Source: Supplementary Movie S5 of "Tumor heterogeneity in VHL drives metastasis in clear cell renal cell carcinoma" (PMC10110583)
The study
The authors delete the tumor suppressor gene VHL in kidney cancer cell lines by CRISPR/Cas9 and study how cells with and without VHL affect each other, in culture and in tumors.

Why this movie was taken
It is a 2D scratch assay testing the role of periostin (POSTN), a secreted cell-adhesion protein. Mouse RENCA (RC) cells are grown as mixed cultures to about 90% confluence and scratched with a pipette tip to make a gap. Left panel (a): VHL-WT cells with VHL-KO cells. Right panel (b): VHL-WT cells with VHL/POSTN double-knockout cells. Red is mStrawberry, marking VHL-WT cells; green is EGFP, marking the knockout cells. The colours show cell identity only. White dotted lines run along the gap edges in the first frame; the paper does not explain them. Methods give a 10x objective, one image every 15 min for 20 h; no clock or scale bar is visible in the frames supplied, and the file's frame count does not clearly match that timing.

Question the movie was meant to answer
Does deleting POSTN in the VHL-KO partner cells change how the VHL-WT cells move, and if so, how?

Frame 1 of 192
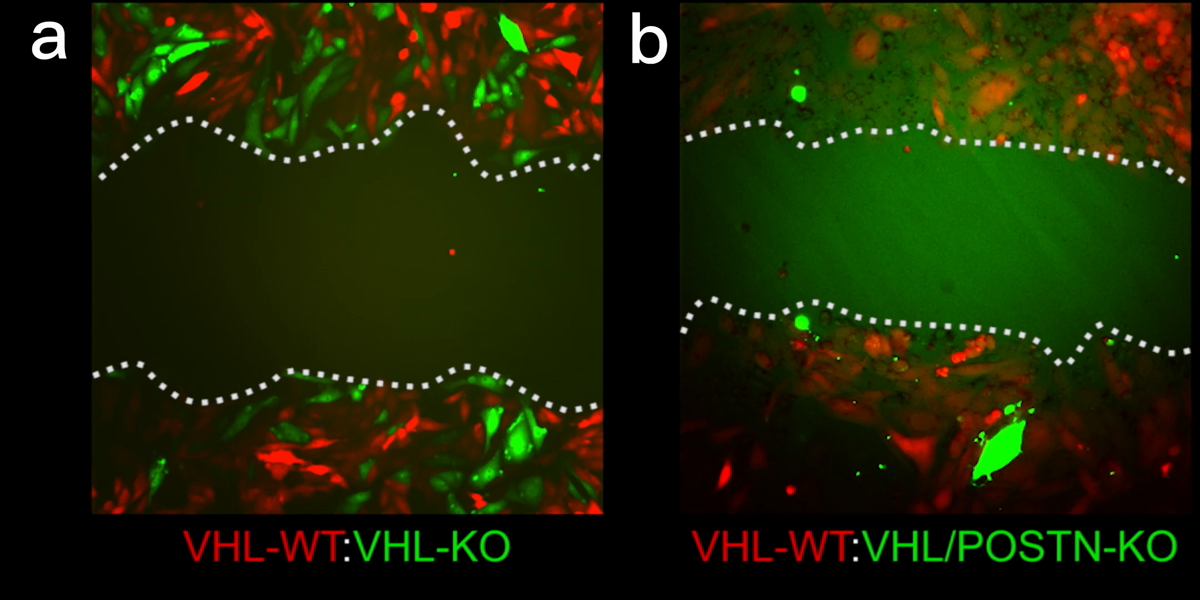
Two kinds of kidney cancer cell share each wounded sheet, and the scratch has just given them free space to invade. VHL normally marks HIF-α for destruction. In this RENCA line, other work found that deleting VHL makes the cells more mesenchymal and migratory and raises POSTN expression through HIF-1α [PMC4928183]. Periostin settles in the matrix and binds integrins, which can promote adhesion turnover and migration. Because it acts outside the cell, VHL-KO cells could supply it to VHL-WT neighbours. The test removes POSTN only from the knockout partner and asks whether the WT cells then move differently.

Both gaps are essentially cell-free, with only scattered small particles, so migration has yet to show. In the VHL-KO mixture, spindle-shaped WT and knockout cells are intermingled, and several EGFP-marked cells lie along the wound margin, some parallel to it. In the double-knockout mixture nearly every cell that can be made out is mStrawberry-marked WT, and at one end of a margin a tapered WT tip already lies over the marked edge, so it must not be counted later as invasion. Only one large EGFP cell and a few small round bodies stand out; EGFP-channel haze fills the empty gap and could hide dim partners. This gap also starts about a fifth narrower, so how far WT cells advance will be more telling than whether the gap closes.

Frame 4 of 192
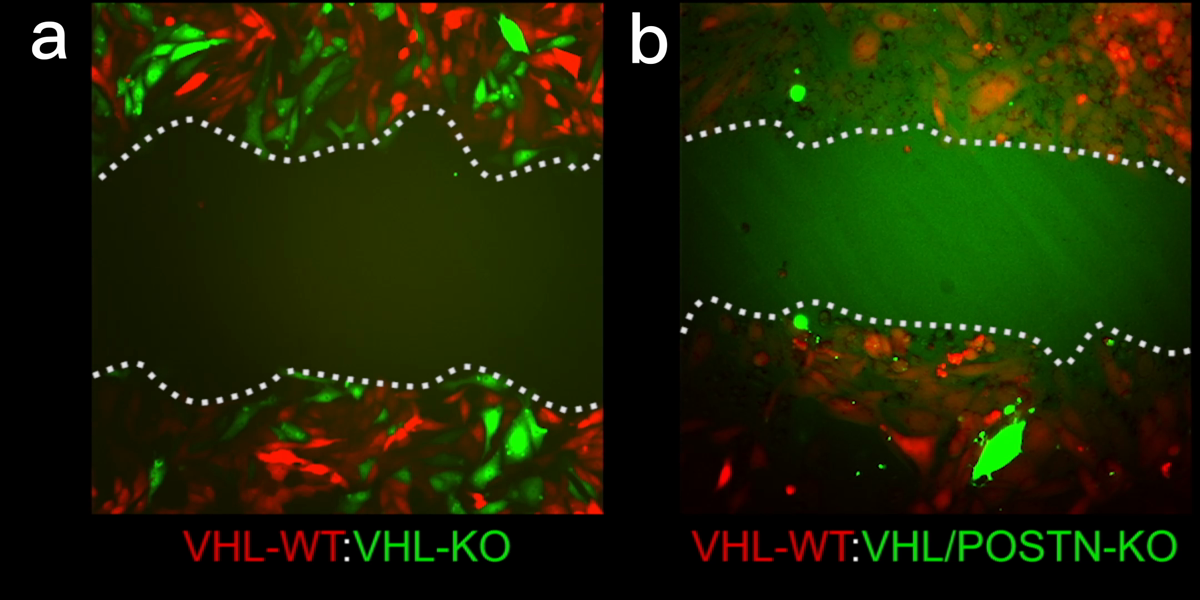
Neither sheet has begun to invade: in both mixtures the margin cells hold their positions and outlines, and no mStrawberry-marked WT cell or EGFP-marked partner has put a new protrusion into the gap. This is the first new image after the opening one, so only a single imaging step has passed, about 15 min by the methods. That is too short to call a lag. In other epithelial and carcinoma cultures, margin cells first reseal torn membrane, then polarise, extend Rac-driven lamellipodia and build new integrin adhesions before their bodies move. These cells are probably at that stage, although thin lamellipodia could go unseen in the fluorescence.

A couple of specks have vanished from the gap beside the VHL-KO mixture, so they were probably loose debris rather than migrating cells. The matching stillness says nothing yet about periostin. It does give both cultures a stable starting edge against which later WT advance can be judged.

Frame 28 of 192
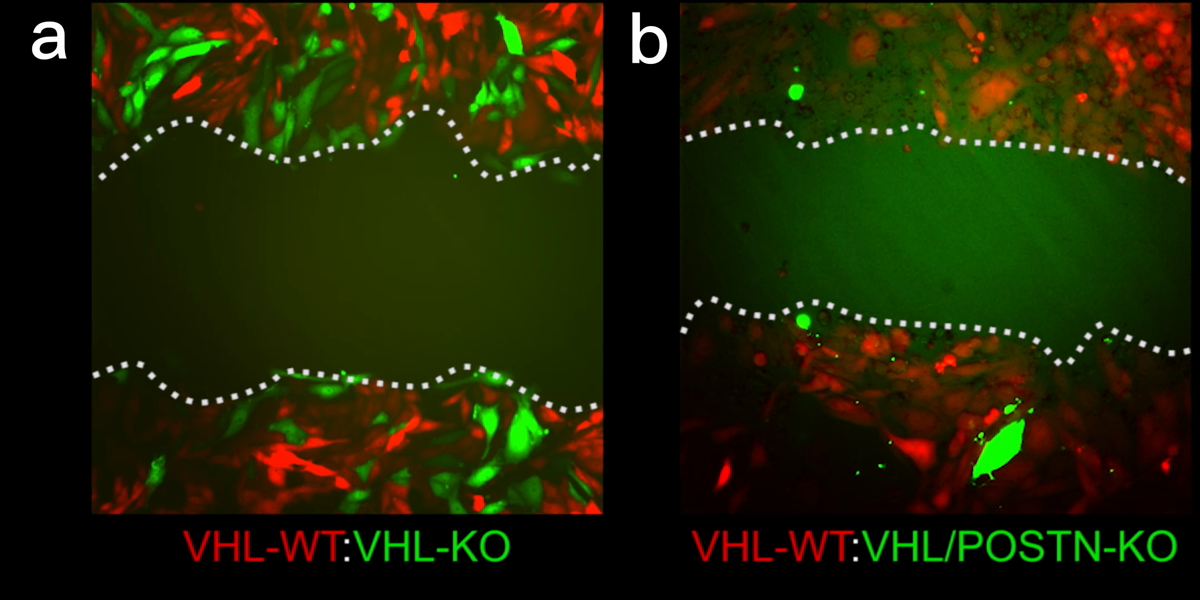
The first movement is at the edge of the VHL-KO mixture, and it comes mainly from the knockout cells. A few EGFP-marked cells along both margins have shifted or spread, reaching the original edge and in places just past it, while mStrawberry-marked WT cells behind them change shape and position only slightly. These edge cells are probably extending lamellipodia and forming new integrin adhesions, the step before their bodies can be pulled forward. If they also deposit periostin there, WT cells could later meet it, but the movie does not show the protein.

In the double-knockout mixture, no WT cell has clearly entered the gap. Rounded WT cells behind one margin regroup without advancing; they may be weakly attached or injured by the scratch. Background in the EGFP channel weakens here, which should not be read as cell loss. The WT populations have not yet diverged in advance, so any periostin effect remains undecided.

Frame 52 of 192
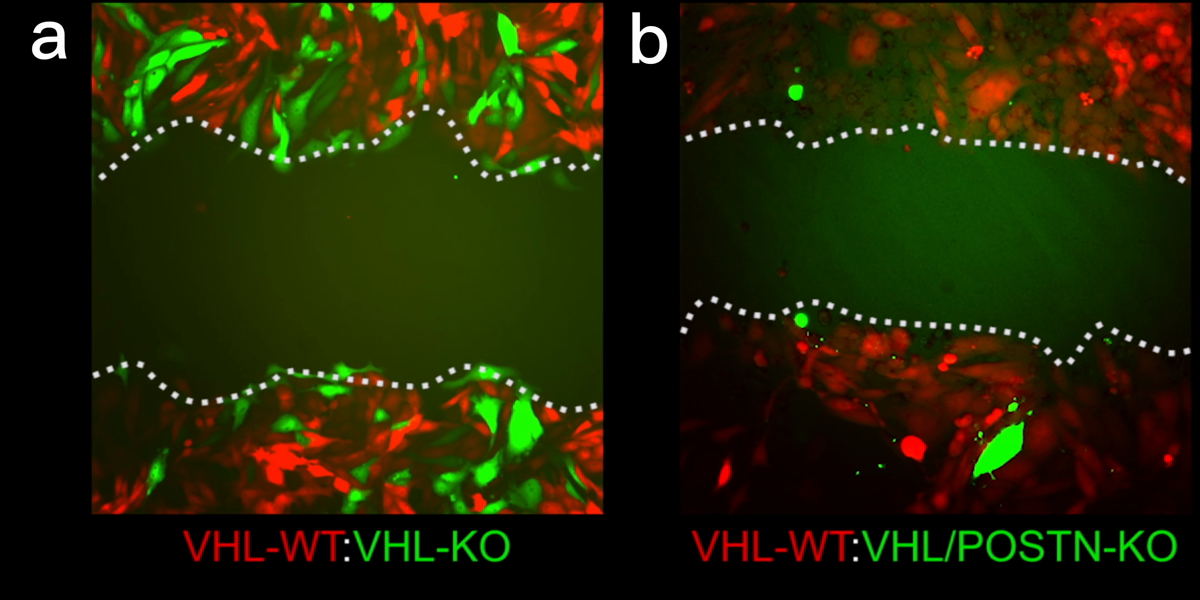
Knockout cells still lead the invasion in the VHL-KO mixture, and the first WT cells have now followed them over the edge. At one margin an EGFP-marked cell stretches perpendicular to the edge and pushes its front past the starting line, probably by actin-driven protrusion gripping bare substrate while its rear stays anchored in the sheet. On the opposite margin a knockout cell spreads its lamella along the edge, and two or three WT cells tucked directly beneath it reach and cross the line by a fraction of a cell length, roughly 20 µm if this field matches the scale bar of a companion movie. The WT cells stay behind their partner rather than overtaking it. Their rising mStrawberry signal need not mean more cells, but a few WT cells in this sheet do round up and split into pairs, so WT division adds some.

In the double-knockout mixture both margins hold, and the WT tip that overlapped the edge at the start has gained at most slightly. Deep behind one edge, a spread WT cell withdraws its tapered end and rounds up, which could be entry into mitosis or loss of adhesion; a daughter pair would settle it. WT advance has only begun to differ, and few distinct double-knockout cells are available for comparison.

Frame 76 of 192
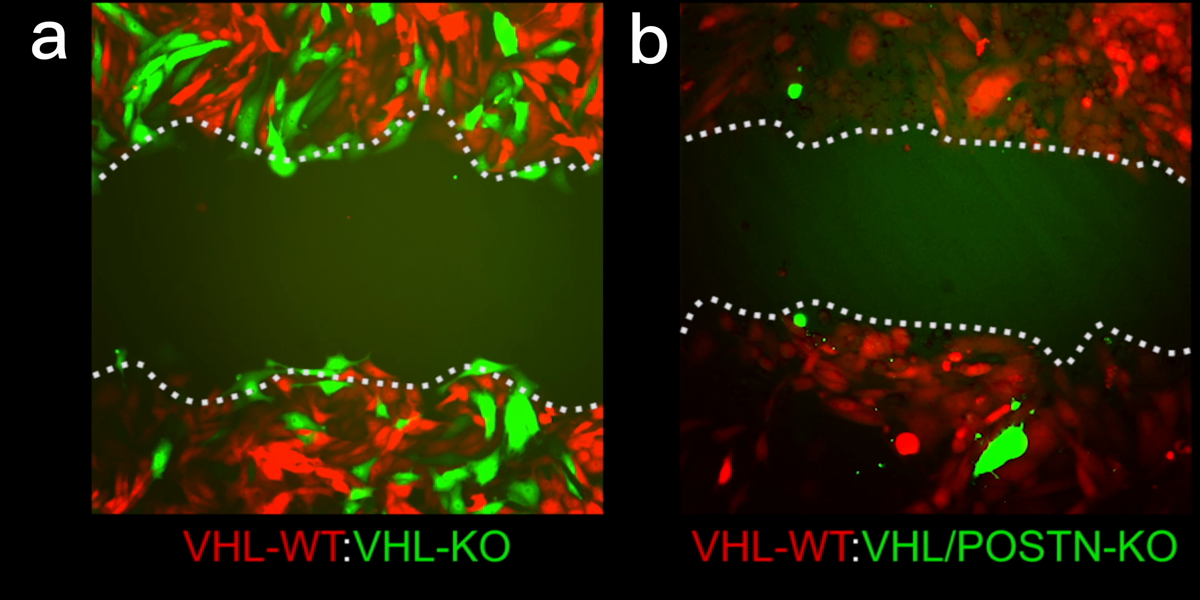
The VHL-KO cells keep pulling the wound edge forward, and VHL-WT cells now follow on both margins. The knockout cell that had stretched across one margin has moved more of its body into the gap, with a broad, rounded front and a narrower rear still in the sheet. Further along that margin, WT cells begin to fill a deep concave notch, pushing past the starting line from one of its sides. On the opposite margin, knockout cells spread further out, and the WT cells tucked against them elongate beyond the line. WT cells now occupy ground past the line along about a sixth of each margin. They could be following through cell–cell contact, freed space or matrix left by the leaders; periostin is one candidate, but nothing here singles it out.

In the double-knockout mixture, WT cells reshape near the margins, yet none newly enters the gap. The rounded WT cell has stayed round without producing daughters, so lost adhesion or stalled division now seems likelier than normal mitosis. WT advance now differs clearly between mixtures, though still by less than a cell length.

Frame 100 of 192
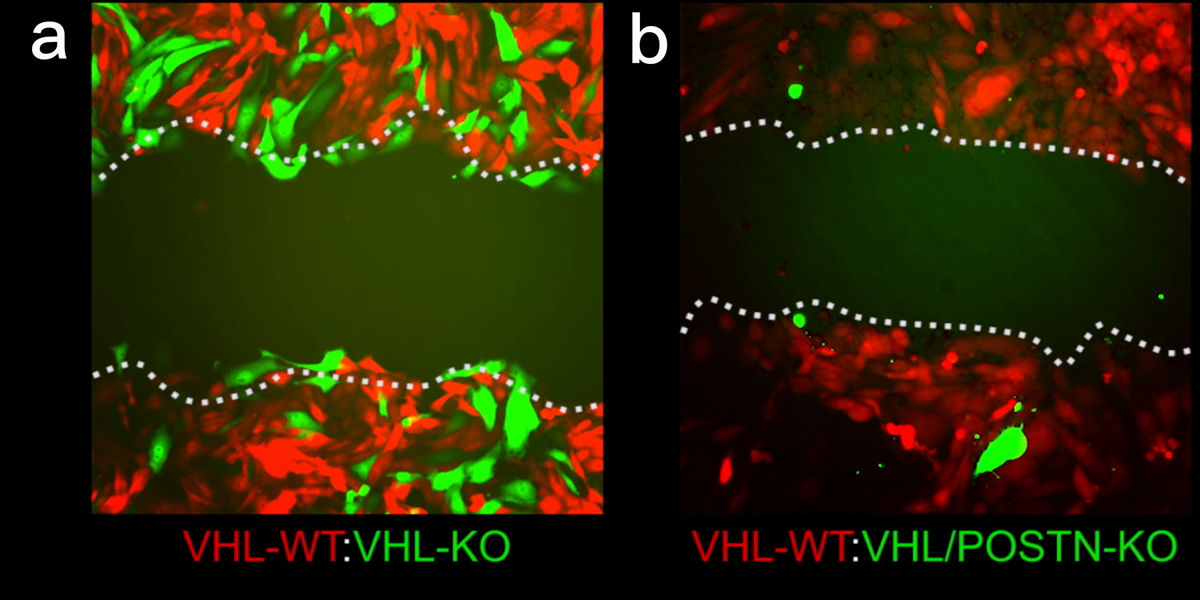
The VHL-KO cells keep spreading at the front, and the VHL-WT cells beside them gain ground past the starting line, now along about a third of each margin. The knockout leader turns its rounded front into a broad crescent along the bare substrate, probably a lamella spreading sideways more than forward. WT cells move further into the concave notch on that margin, and on the opposite margin a wedge of WT cells beside a knockout cell pushes a little further out, still less than a cell length. One knockout cell there rounds up on thin trailing fibres and then becomes two lobes with a cleft between them, so it is probably dividing at the front, though the lobes have not yet parted. WT cells near the same margin also round and split into small pairs.

In the double-knockout mixture, the margins still hold. The rounded WT cell becomes lobed, then draws out a thin, branched process, which could be blebbing or the start of re-attachment. Another WT cell deeper in that sheet seems to break into small round bodies, more like death than division. If some of these WT cells are unhealthy, their failure to advance cannot be credited to missing periostin alone.

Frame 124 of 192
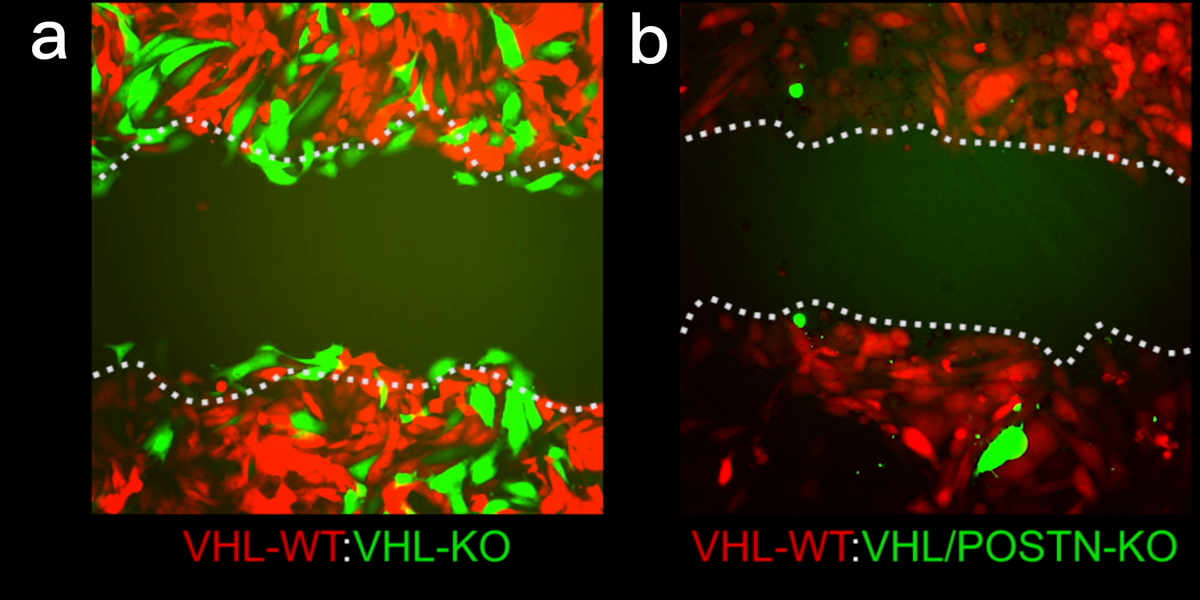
The VHL-KO cells are still leading a slow advance, now along more of the front, and one has completed a division there. On the margin opposite the crescent-shaped leader, the two lobes of the knockout cell that had rounded pull apart into separate spread cells, one sliding along the edge and one further out, so daughters help cover the gap. Also there, an arched knockout cell pushes outward, WT cells fill in beneath it, and the WT wedge broadens against its knockout neighbour more than it moves forward. Beside the crescent-shaped leader, smaller knockout cells emerge past the starting line while the leader gains little ground, and WT cells bridge the concave notch on that margin. WT cells now lie past the line along about half of each margin. This fits WT cells taking up space opened by their partners, through contact, crowding or deposited matrix; it does not isolate periostin.

In the double-knockout mixture, neither margin advances and the one large, distinct EGFP-marked cell stays in place. The WT cell that had rounded and become lobed has re-spread into a spindle, so its rounding was probably a reversible loss of adhesion. The fragmented cell nearby remains in small bodies, which fits death. At least some WT cells can therefore reattach yet do not invade, though sheet health and sparse visible partners still confound the comparison.

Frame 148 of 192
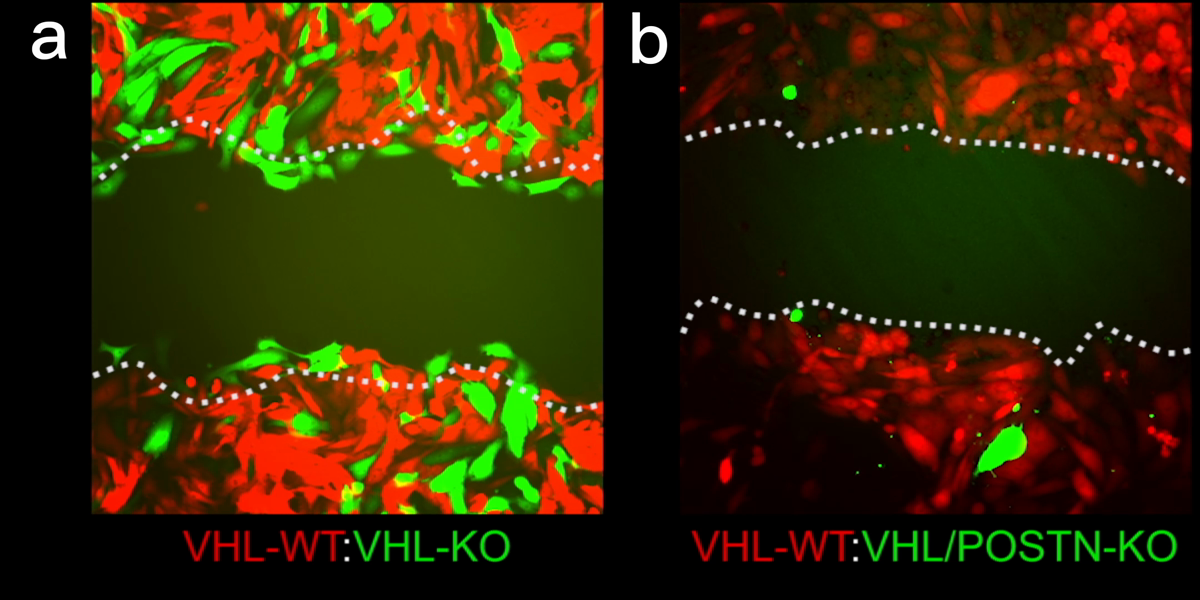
The VHL-KO mixture keeps moving into the gap at much the same slow pace, with WT cells supplying a good share of the gain. On one margin, a knockout cell that lay obliquely at the starting line turns parallel to it and slides past, WT cells occupy the concave notch behind it, and smaller knockout cells settle beside the crescent-shaped leader, whose front barely moves. On the opposite margin, the leading WT cell keeps its place against its knockout neighbour and draws out a thin, tapered rear, as if its front is anchored while its body contracts forward. That looks like active migration, not only crowding from behind. Elsewhere on that edge, two WT cells already past the line lose their spread shape: one changes from a sphere to a two-lobed body, and its neighbour rounds up in place. Either could be entering division, but no separated daughters appear.

In the double-knockout mixture, WT cells still do not newly enter the gap. Two small, round EGFP-marked bodies drift slightly without spreading, so they are probably poorly attached cells or remnants and offer little evidence about how these partners migrate.

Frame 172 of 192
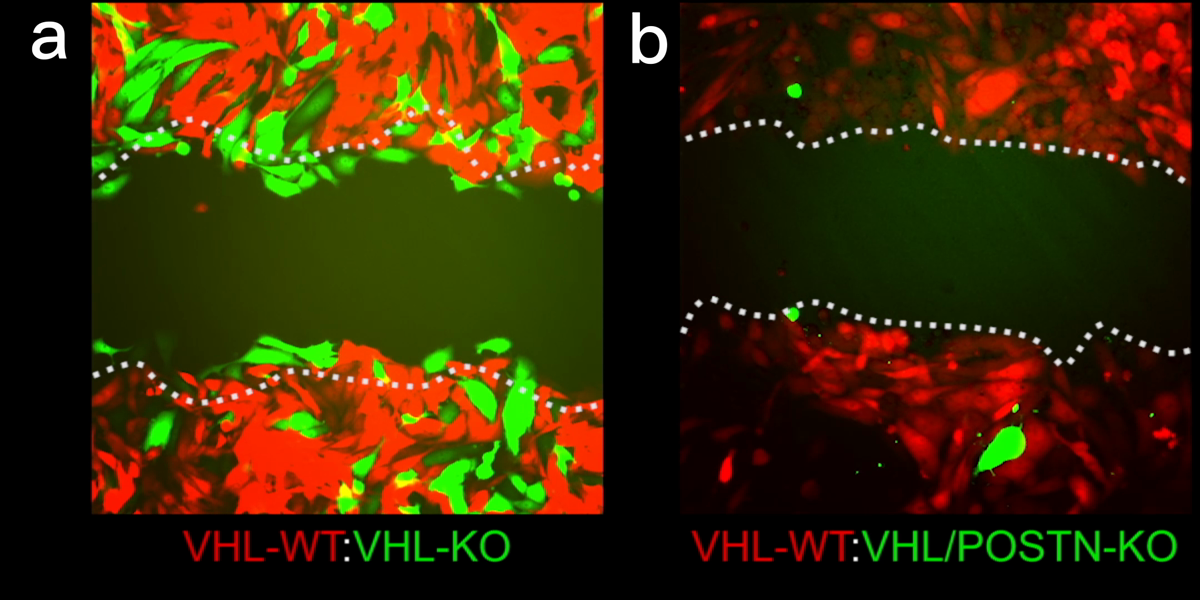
The VHL-KO population is adding cells at the front as well as migrating. A knockout cell that lay flat past the starting line rounds into a sphere, then resolves into two similar round bodies side by side. This sequence fits mitosis, with rounding as the cell loosens its adhesions, then separation of daughters that have yet to re-spread. A neighbouring knockout cell has also drawn into a sphere next to them, and at the other end of the same margin a third has just rounded up on a thin tail and may be following. Division could therefore contribute to gap coverage independently of periostin.

On the opposite margin, the arched knockout cell straightens along the edge, and the WT wedge beside it broadens and edges outward. The two small, rounded WT bodies there flatten into angular shapes, so they were living cells re-attaching. WT cells now lie past the line along about two thirds of both margins.

In the double-knockout mixture, WT cells still hold at the margins, with only the original tip beyond the line. The contrast in WT advance has widened but is still about a cell length, and the unequal cultures limit what can be credited to periostin.

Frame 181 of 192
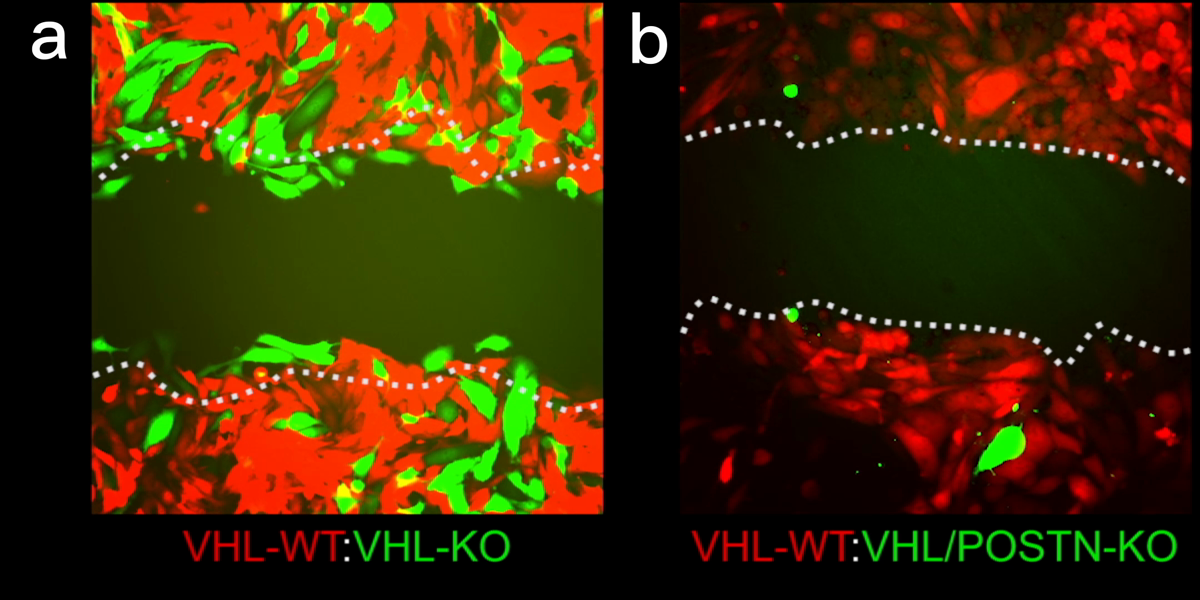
The VHL-KO daughters are re-attaching and a second division follows at the same front. The two round bodies past the starting line draw together with the neighbouring rounded knockout cell, become lobed and flatten into one compact patch, as expected when rounded cells rebuild their adhesions; their shared outline no longer lets me count cells. At the other end of that margin, the knockout sphere on the thin tail elongates, pinches and resolves into two bodies, while a third, smaller bead swells on its old tail. That is probably another mitosis, with cytoplasm flowing back along a retraction fibre as the daughters begin to spread.

On the opposite margin, the WT wedge and the knockout cell beside it gain only slightly. A small WT cell beneath that knockout cell rounds up, and an EGFP-bright speck that had lain beside it now overlaps its body. The WT cell may be entering mitosis or losing adhesion; the speck is probably a knockout-cell fragment lying on it or taken up, so it does not show a change of identity.

In the double-knockout mixture, WT cells still hold the margins. WT advance beside VHL-KO cells is small over this short interval, so it adds little to the case for periostin.

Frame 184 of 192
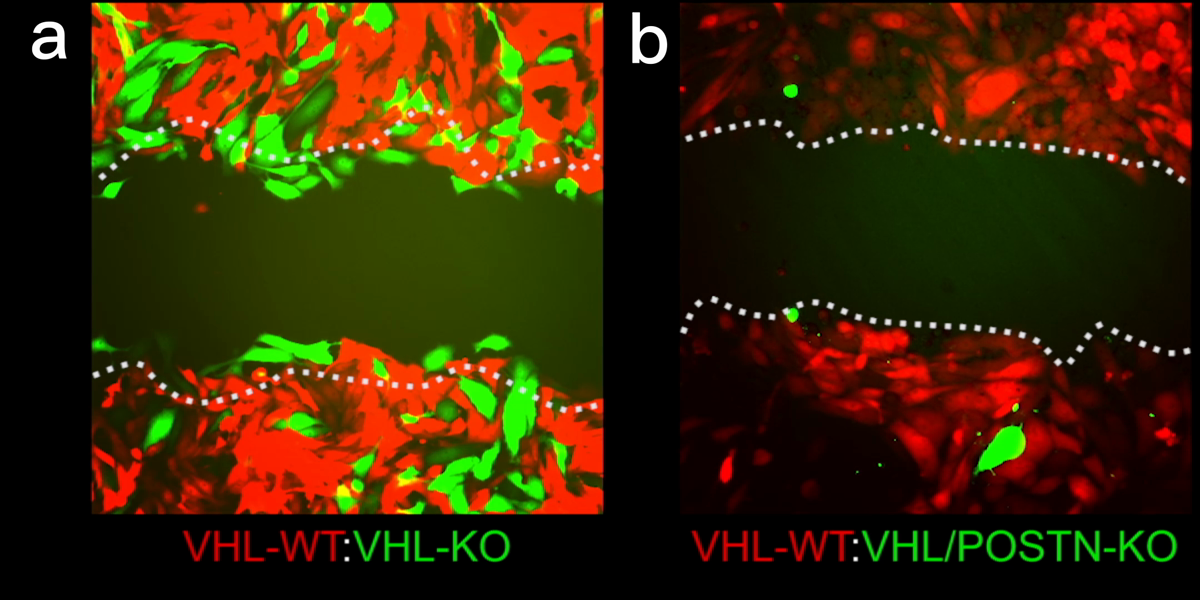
The VHL-KO front is adjusting its adhesions rather than gaining ground. One EGFP-marked cell at the far end of the margin with the crescent-shaped leader draws its spread body into a smaller, brighter, angular shape. It is probably contracting after losing some of its grip; the brightening fits a thicker cell and need not mean more EGFP. The bodies from the nearby division do the opposite: they flatten and dim as they spread along the old tail, which fits daughters rebuilding adhesions. On the opposite margin, the knockout cells and the WT wedge beside them hold the same front, so the wedge's earlier gain is kept but not extended.

The small WT cell beneath those knockout cells changes from round to slightly lobed, and the EGFP-bright speck stays on it. No daughter pair appears, so mitosis is unproven, and blebbing or partial re-attachment fits as well.

In the double-knockout mixture, WT cells remain at the starting line without visible change. This short interval leaves the difference in WT advance as it was, with no new evidence on periostin.

